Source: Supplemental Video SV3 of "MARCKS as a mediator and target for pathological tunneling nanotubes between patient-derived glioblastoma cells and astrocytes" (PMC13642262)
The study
The authors co-culture patient-derived, PTEN-null glioblastoma cells (JX14) with normal human astrocytes (NHA) and study tunneling nanotubes (TNTs), thin actin-containing tubes that can connect cells. They test the protein MARCKS, its kinase PKC, and MED2, a cell-penetrating peptide made from the MARCKS effector domain.

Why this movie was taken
It is the MED2-treated live recording, to compare with an untreated co-culture (Video SV2). JX14 and NHA were seeded 1:1 on Geltrex-coated glass and filmed by live confocal microscopy (60x), with z-stacks every 3 min, then rendered in 3D. The methods say NHAs carried CellMask Orange Actin stain. The related figure shows JX14 in magenta and NHA in green, but this movie appears mainly red and green, and the paper does not say what each colour is here. The main panel is a close-up; the inset at top right shows a wider view with the close-up area boxed. Scale bar 1 µm. The clock at bottom right runs from about 8 min to about 1 h 3 min; its zero is not defined.

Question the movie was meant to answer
In the presence of MED2, what do thin cell extensions do over time, and what shape do they have?

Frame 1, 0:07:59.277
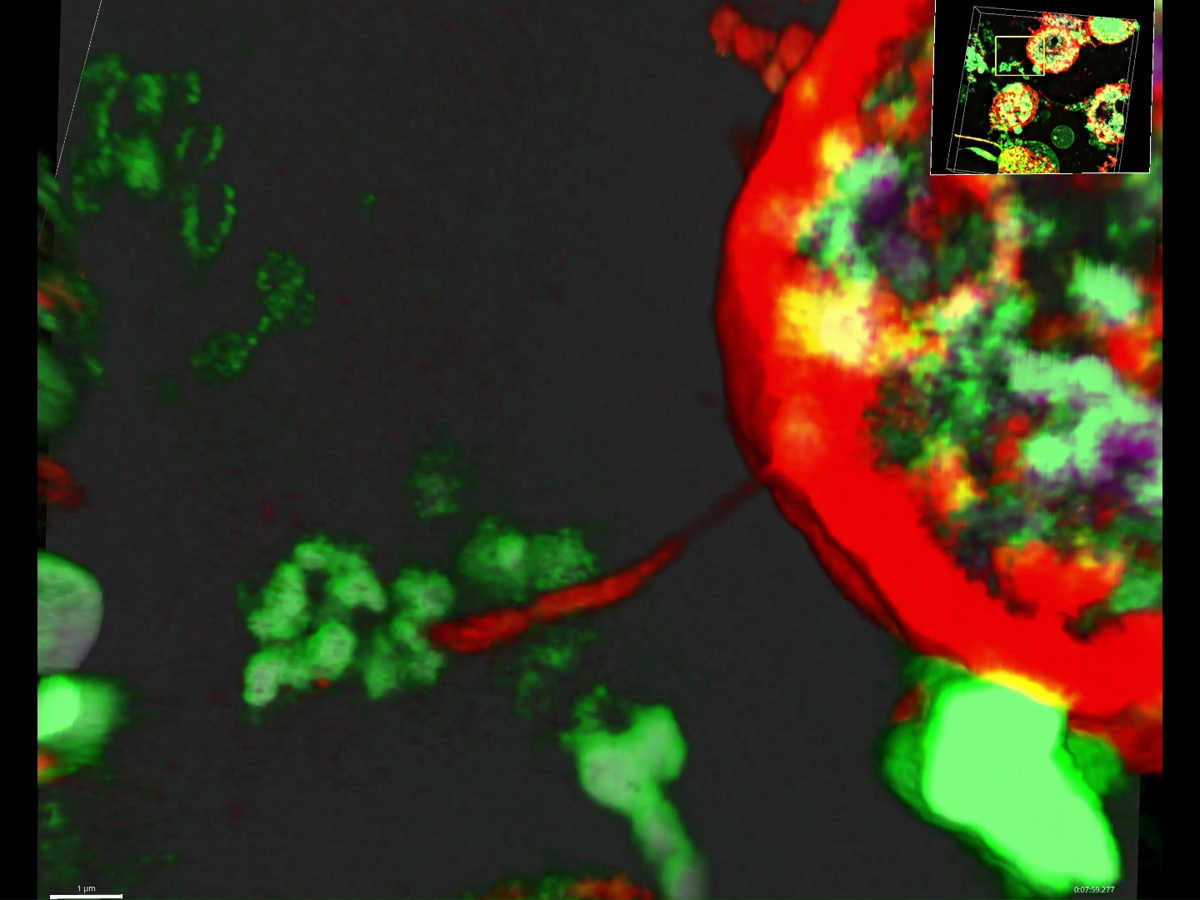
The system is a co-culture of glioblastoma cells and astrocytes that can build tunneling nanotubes. In other work, these are thin, actin-supported membrane tubes that bridge cells and can carry mitochondria between glioblastoma cells and astrocytes (PMC8282675). MARCKS plausibly influences them because its basic effector domain binds PIP2 at the inner plasma membrane and cross-links actin, until PKC phosphorylation or calmodulin releases it. MED2 carries that domain's sequence, so it may compete for these partners. The movie tests whether extensions made in its presence persist, connect or change shape.

At this moment, one large, rounded cell with a strongly labelled periphery, probably cortex and membrane, sends out a single process about 5 µm long. The process is uneven, with a faint, narrow base and a thicker, brighter outer half, so membrane or actin may be concentrated distally. It ends against a lobed cluster carrying the other label, which could be vesicles, debris or fragments of a neighbour. No intact cell is visibly joined at the tip, so a filopodium or retraction fibre fits as well as a nanotube. In the inset, one cell's tapering arm continues as a faint, beaded thread toward another cell, a better candidate for a connection, though barely resolved. Because the labels are unassigned, I cannot say whether the parent is JX14 or astrocyte. Most cells are rounded, but one frame cannot attribute this to MED2.

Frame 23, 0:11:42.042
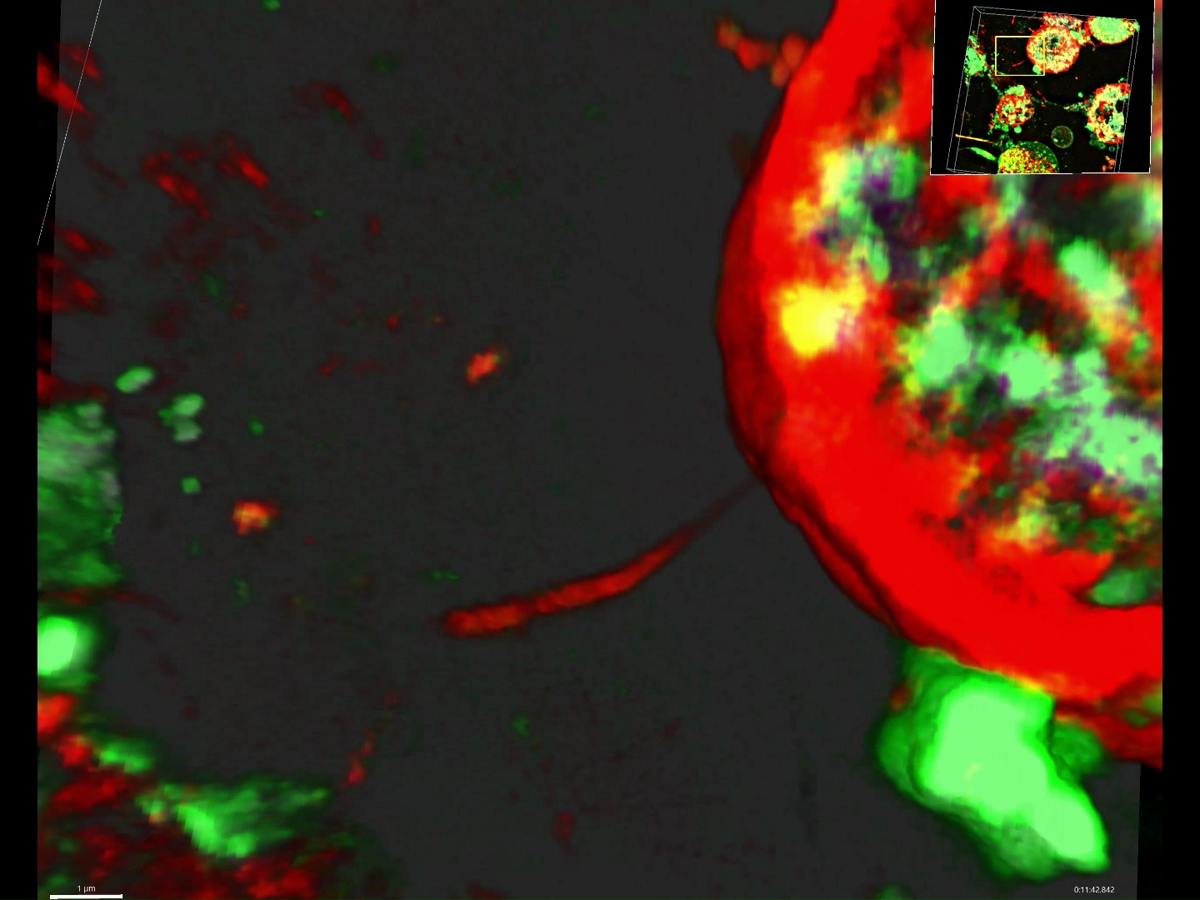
The process outlasts the material at its tip. The lobed cluster and nearby fragments have disappeared, while the process keeps nearly its length, its curve and its faint base, its tip lying only 0.2-0.3 µm nearer the cell. The cluster was therefore probably loose vesicles or debris, or a neighbour's part that withdrew, rather than a firmly joined partner. The process now ends freely, with no visible bridge. Two small bodies carrying both labels have come into view in the gap, away from the process.

In other cells, filopodia can grow or shrink by micrometres within minutes (PMC6689027), so little net change suggests a stabilised actin core, balanced turnover, or adhesion to the Geltrex. Its gentle bend also argues against a taut tube pulled between two cells. Inside the parent cell, the labelled compartments look different, but cortex also covers more of the interior. A shift in the imaged depth is therefore as likely as organelle movement, and could also have removed some of the loose material. The large body against the cell stays attached.

These frames effectively compare two volumes, so faster growth and retraction between them would be missed, and MED2's role remains untested here.

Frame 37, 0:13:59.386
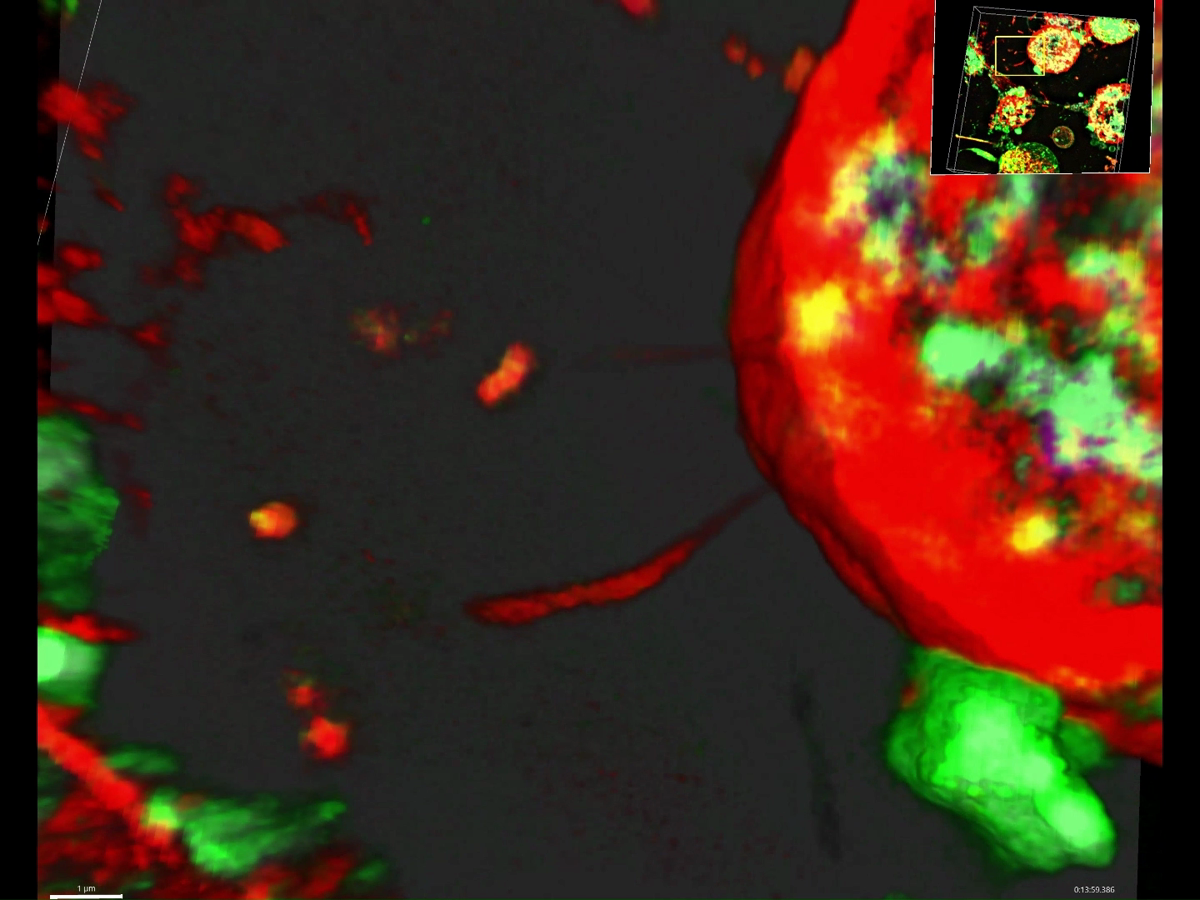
The cell's long process shortens slightly, and a second one comes faintly into view. The first keeps its bend, but its tip lies about 0.4 µm nearer the cell after allowing for the cell's drift of about 0.2 µm, and its bright part has gone from about 3.6 to 3.3 µm. Slow disassembly of its actin core or release of the tip from the substrate would fit, although tilt in depth could contribute. Its base remains faintly continuous with the parent cell.

A faint, straight process about 2 µm long now leaves the cortex further along the same flank. It ends just short of a small fragment carrying both labels, which was already visible 2 minutes ago, so no contact is visible. It could be a young filopodium, in which bundled actin pushes out the membrane, or an existing process that has only now become detectable.

The second explanation deserves weight because several things become more distinct together: this process, the fragments carrying both labels and a strand about 2 µm long near the opposite cell. Cortex also covers a little more of the large cell's interior. A small shift in the imaged depth would produce all of these at once, without growth or organelle rearrangement. The changes occur in one step between volumes.

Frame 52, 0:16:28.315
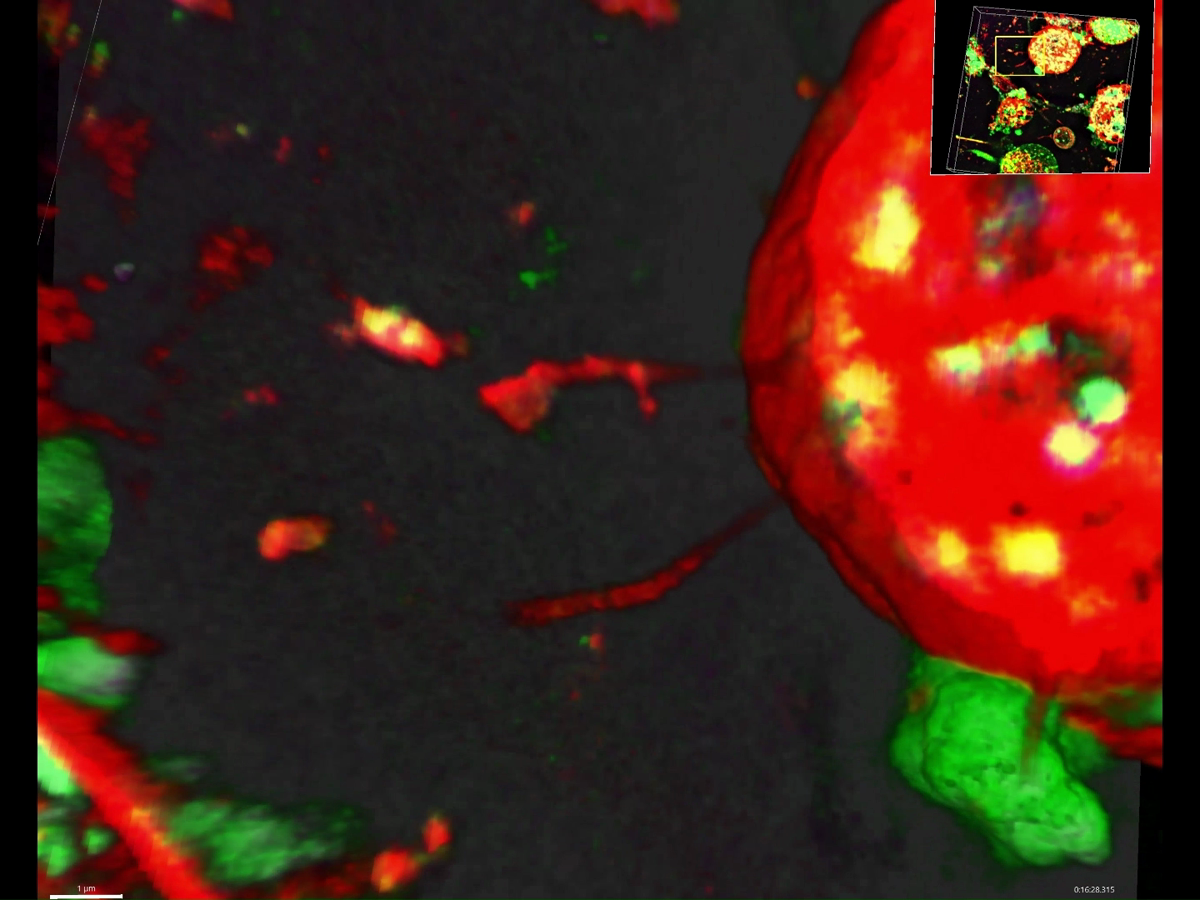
The cell's second process is now clearly seen, but this is probably a change in the imaged depth rather than growth. Cortex now covers most of the cell's interior, a thick strand of the other cell has come into view, and in the inset several cells show fine extensions together. A simultaneous change in unrelated cells fits a shifted slab better than local actin assembly, so I would not read a growth rate from it. In other glioblastoma co-cultures, filopodia lie in the lowest optical plane (PMC8282675), so a slab nearer the substrate could expose them.

The process's visible length is about 3.5 µm. It is beaded and crooked, with a short side spur and a tip swollen to almost 1 µm, unlike the smoother first process. The swelling lies where the dual-labelled fragment lay before, so it may be that fragment joined to the shaft, although it now carries mostly one label. No partner cell is joined.

The first process keeps its bend but is dimmer. Its tip lies almost 0.5 µm nearer the cell beyond the shared drift, and its bright part is about 0.4 µm shorter, through retraction or because it tilts partly out of the slab. Irregular shapes might reflect MED2 disturbing membrane-actin coupling, but this movie alone cannot show that.

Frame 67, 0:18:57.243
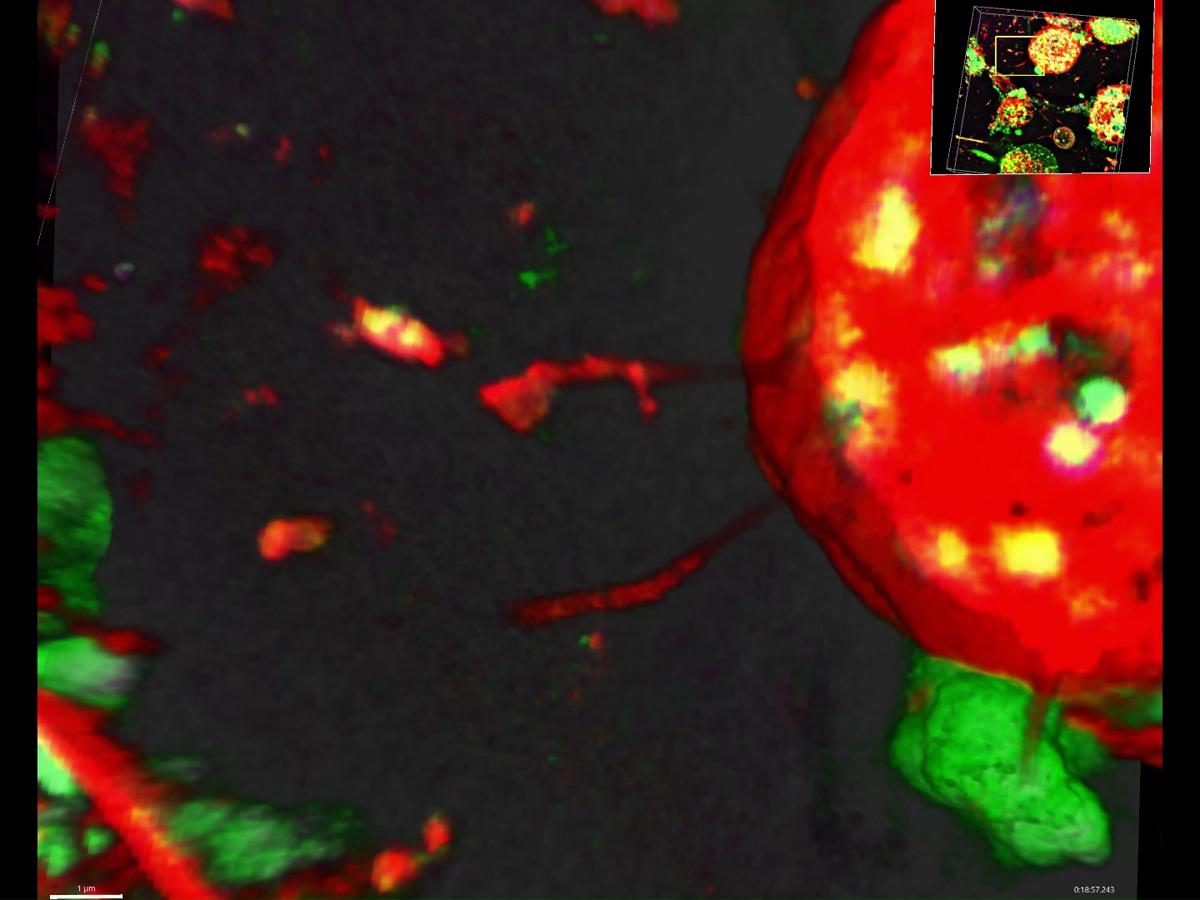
Neither the cell nor its two processes visibly changed over these 2.5 minutes. The second process keeps its crooked shaft, side spur and swollen tip, the first keeps its bend and length, and both still end without a partner.

This stillness is probably not evidence of stabilised actin. The internal compartments and loose fragments, which differed between earlier volumes, are also unchanged in every detail, which living cytoplasm and free particles would rarely manage. The changes so far arrived near 8, 12 and 16.5 minutes, so volumes are about 4 minutes apart and one is most likely being held on screen while the clock advances. Turnover, growth or cargo movement could therefore be continuing unseen.

The second process has been seen clearly in only one volume, and that volume probably lies at a different depth from those before. Whether it grew, and whether its swollen tip lasts or MED2 affects it, remains open. If it disappears just as the cell's interior returns to its earlier appearance, depth rather than retraction would be the better explanation.

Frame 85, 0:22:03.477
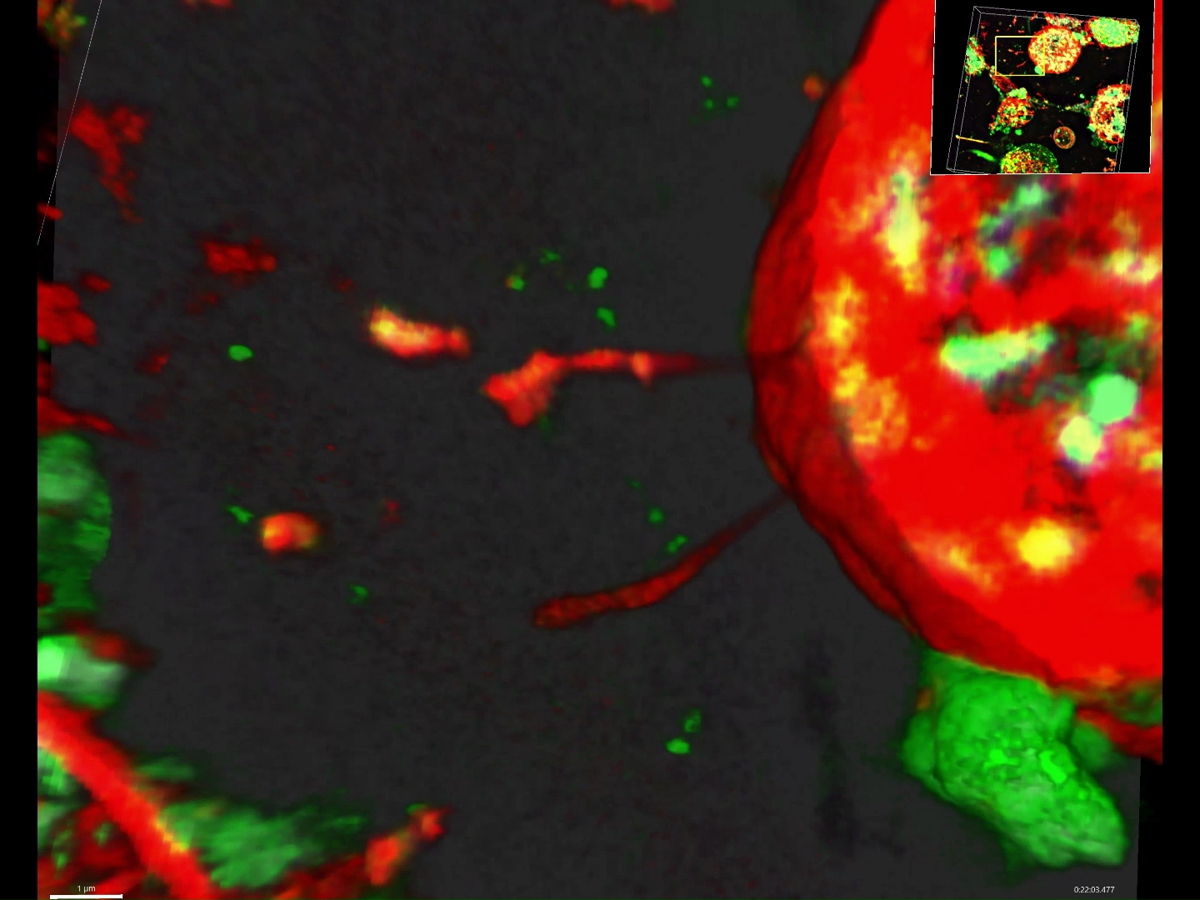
The second process looks simpler without becoming much longer. Its side spur has shrunk to a small bead on the shaft and the shaft has straightened, so the spur was probably a short-lived actin branch or membrane fold, though it may have turned in depth. The swollen tip persists in a more lobed form, so it is more than a one-volume feature. A fragment carrying both labels lies nearby but stays separate, and no partner is joined.

The first process stops shortening: its bright part stays near 2.7-3 µm, and its tip shifts by only about 0.2 µm beyond the cell's drift, so any earlier retraction has paused. The whole shaft begins to tilt, by roughly 5°, toward the large body attached to the cell.

Small puncta of the other label have appeared between the cells. Most are well clear of the shafts, but one lies within about 0.2 µm of the first process near its base and a faint one sits beside the second's swollen tip. Proximity in one volume is not evidence of cargo transport, and they could be vesicles or debris. Slightly more of the cell's interior is exposed again, so the imaged depth may be moving back. Everything changed in one step, supporting the held-volume reading.

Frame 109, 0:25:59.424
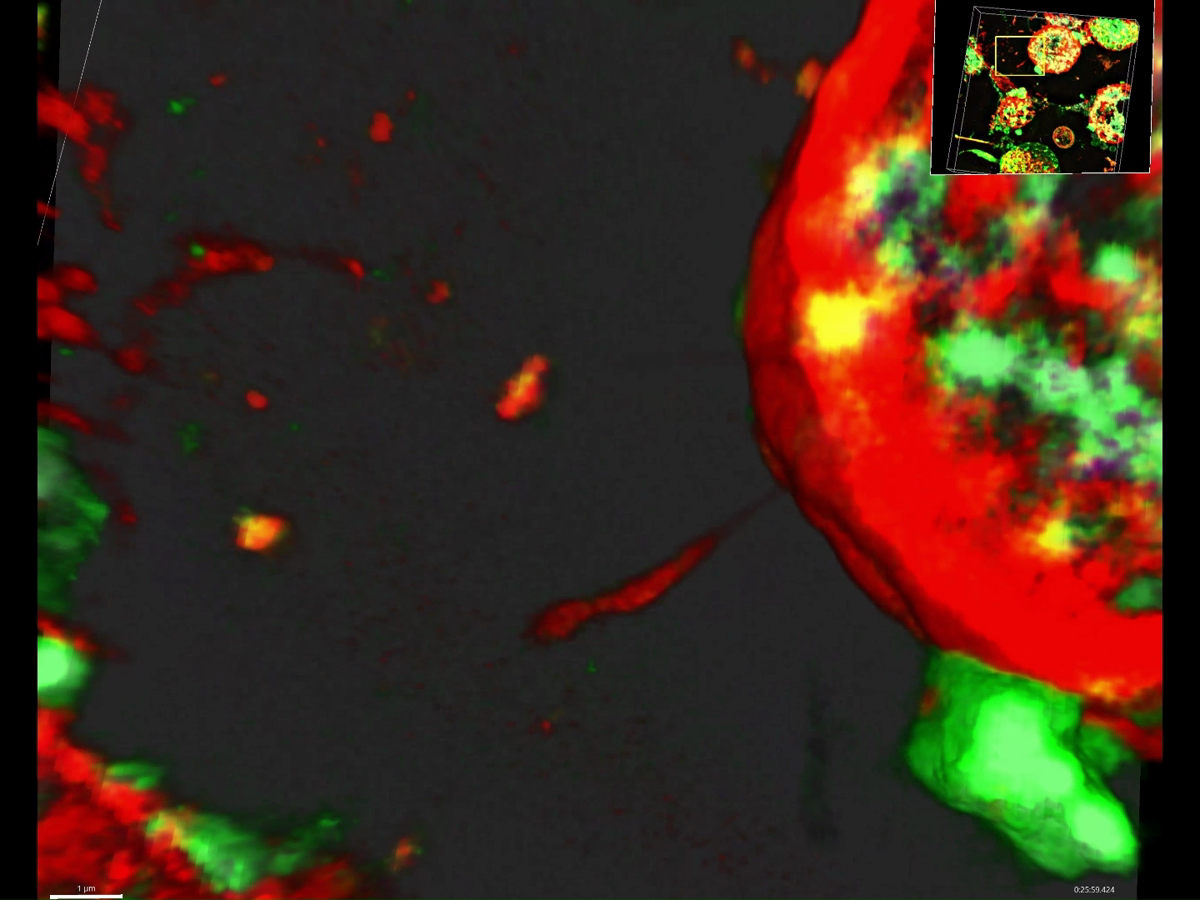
The second process has almost disappeared from view, but the cell probably did not lose it. The cell's interior now closely repeats its pattern at 14 minutes, more closely than that of the volume just before. The faint line leaving the cortex and the 1 µm dual-labelled body beyond it also match what was seen then, in place relative to the cell, in size and in label. The imaged slab has therefore most likely returned to its earlier depth, leaving most of the second process outside it. Retraction or breakage cannot be excluded, but no rate can be given. The body is very probably the fragment seen at 14 minutes rather than a newly shed tip. This process never visibly joined a partner.

This comparison also gives a cleaner measure of the first process. At similar depth, its bright part is about 2.8 µm, against 3.3 µm at 14 minutes, so it has genuinely shortened by roughly 0.5 µm. It has also swung by about 10° toward the body attached to the cell. Its outer half is more uneven, with a swollen tip and a thinner base, perhaps through membrane redistribution. Most small puncta have gone. MED2's role remains untested here.

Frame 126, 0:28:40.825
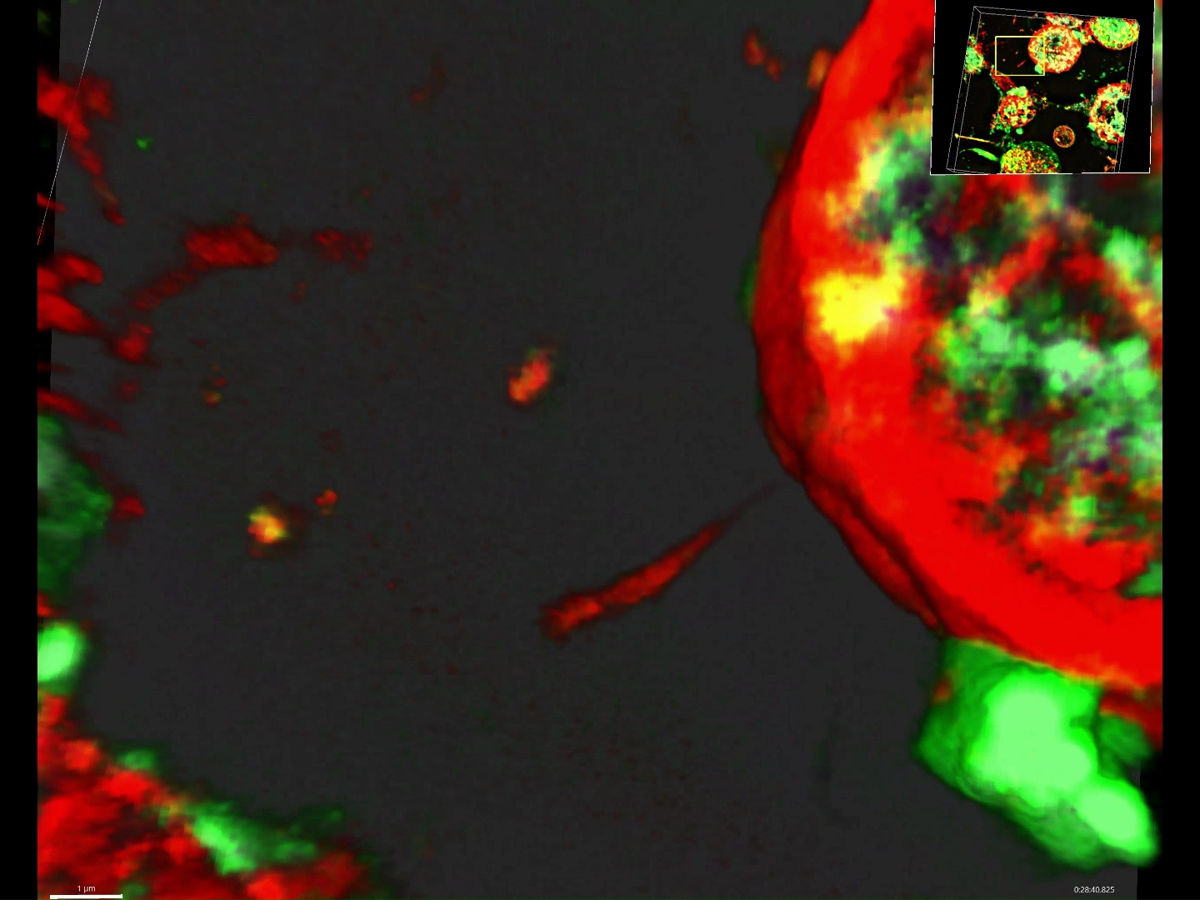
The cell keeps its first process while the last trace of the second leaves view. The faint line from the cortex is gone, and the isolated body beyond it has kept its place while becoming smaller. The same body was visible alone at 12 minutes, before any second process could be seen, so it is not clearly a shed tip. The continuing depth shift of the slab probably explains both changes, with retraction as an alternative. Since the body has not been drawn toward the cell, it is probably resting on, or stuck to, the substrate.

The first process, about 4 µm end to end, does not measurably shorten, but it tilts by another 3-4°. Its swollen tip has slimmed and its wavy outer half is now straighter, leaving a tapered rod on the same thin base. The swelling was therefore temporary, probably redistributed membrane or actin, though a turn in depth could contribute. It still ends freely.

Across the gap, the other cell's strand is thicker near its middle and more broken distally. Inside the large cell, compartments look more divided, which a new depth explains as well as organelle movement. Without a matched untreated recording, none of this can be assigned to MED2.

